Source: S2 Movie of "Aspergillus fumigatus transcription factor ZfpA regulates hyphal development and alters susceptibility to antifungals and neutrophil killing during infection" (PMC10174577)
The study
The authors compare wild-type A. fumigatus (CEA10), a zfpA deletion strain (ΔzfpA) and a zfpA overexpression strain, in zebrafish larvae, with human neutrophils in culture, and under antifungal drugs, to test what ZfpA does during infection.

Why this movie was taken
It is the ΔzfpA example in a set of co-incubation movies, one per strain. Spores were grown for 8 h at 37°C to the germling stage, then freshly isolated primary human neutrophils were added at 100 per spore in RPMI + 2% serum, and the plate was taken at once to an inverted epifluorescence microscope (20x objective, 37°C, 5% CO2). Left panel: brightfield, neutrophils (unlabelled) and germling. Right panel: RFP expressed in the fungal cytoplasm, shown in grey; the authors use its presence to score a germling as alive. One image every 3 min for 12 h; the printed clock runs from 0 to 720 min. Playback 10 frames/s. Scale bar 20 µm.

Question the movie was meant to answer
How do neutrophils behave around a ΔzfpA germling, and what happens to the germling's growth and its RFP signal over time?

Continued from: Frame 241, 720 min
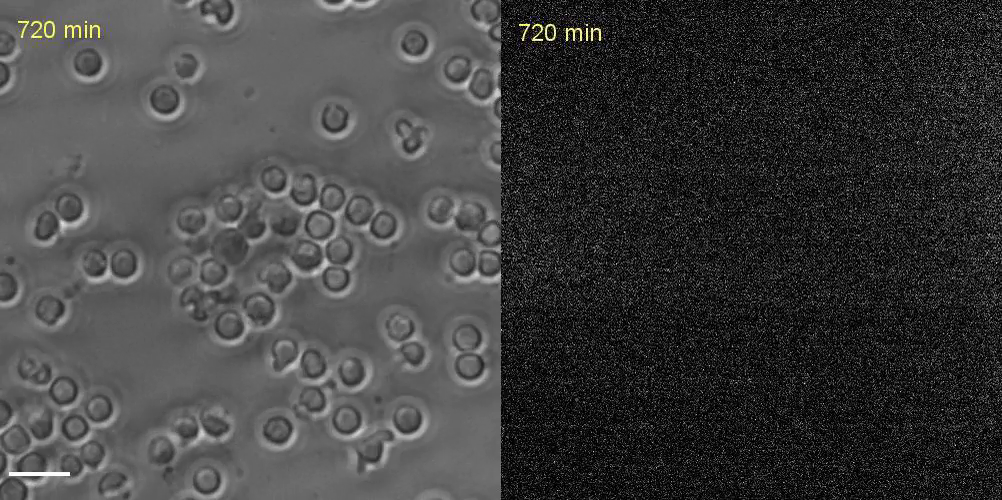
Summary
Neutrophils meet a filament too long to engulf easily, so they attach, recruit others and, in other studies, damage it with oxidants and granule proteins. The ΔzfpA germling started alive, with weak RFP along about 25 µm and neutrophils already attached (0 min). They piled onto it from 12 to 21 min and apparently reoriented it. RFP turned patchy, fell steeply after 21 min, was faint at 27 min, left a trace at 36 min and was gone by 42 min. No elongation preceded the loss, and neither signal nor hypha appeared through 720 min.

The neutrophils outlasted their target's signal. The early pile loosened by 126 min, leaving a persistent core. Mostly round cells gathered around it, especially from 444 min, when they also became more numerous across the whole field; their sheets and files rearranged within minutes, probably through drift and weak contact. Some neutrophils still polarised or changed shape late in the movie, including beside the core from 576 to 627 min. A few core cells turned ragged, shrank or lost their texture in place and probably died, but viability was not measured.

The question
Partly answered. The neutrophils engaged this ΔzfpA germling immediately, clustered on it within about 20 min and kept a cluster there for 12 h. The germling did not visibly grow, and its RFP collapsed between 21 and 42 min without returning. Frames at 0, 12 to 21, 27, 36 and 42 min show the attack and loss; 126, 216, 516 and 720 min show no recovery. Early killing is the best reading. Bleaching is unlikely, because surviving germlings in the wild-type and overexpression movies keep RFP for hours at the same imaging interval; overlying cells or displacement from focus could contribute. Lack of outgrowth is weaker evidence, since one overexpression germling stayed ungrown for more than 8 h, kept its RFP and then grew. In the wild-type movie one germling loses RFP at about an hour and the other grows out, so even wild type can be killed. One ΔzfpA germling cannot show that ZfpA loss caused susceptibility.

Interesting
1. The neutrophils apparently handled the germling mechanically: RFP swung by 3 min, shrank to a bright spot at 6 to 9 min, then reappeared at a new angle. Similar bright spots occur in wild-type and overexpression germlings that survive, so tipping alone does not kill. Reorientation is fairly certain, its role unknown. Test with fast z-stacks, a wall label and actomyosin inhibitors.

2. A stable neutrophil core persisted for more than 11 h after RFP loss, beneath an exchanging fringe. Fungal wall, extracellular DNA or cell adhesion could hold it. Persistence is clear, the cause uncertain: a distant cluster also lasted without visible fungus. Test with DNA and β-glucan stains, DNase, integrin blockade and killed germlings.

3. Neutrophils diverged in state: most became round, some kept reshaping, and several core cells deteriorated where they sat. One turned ragged from about 470 to 483 min, one shrank into dark bodies by 627 min, and one became a featureless disc by 720 min without widening. This could reflect resting, active and dying cells. The shape differences are clear; death is likely but its type unknown. Test by tracking labelled neutrophils with annexin V, a membrane-impermeant DNA dye and an actin reporter.

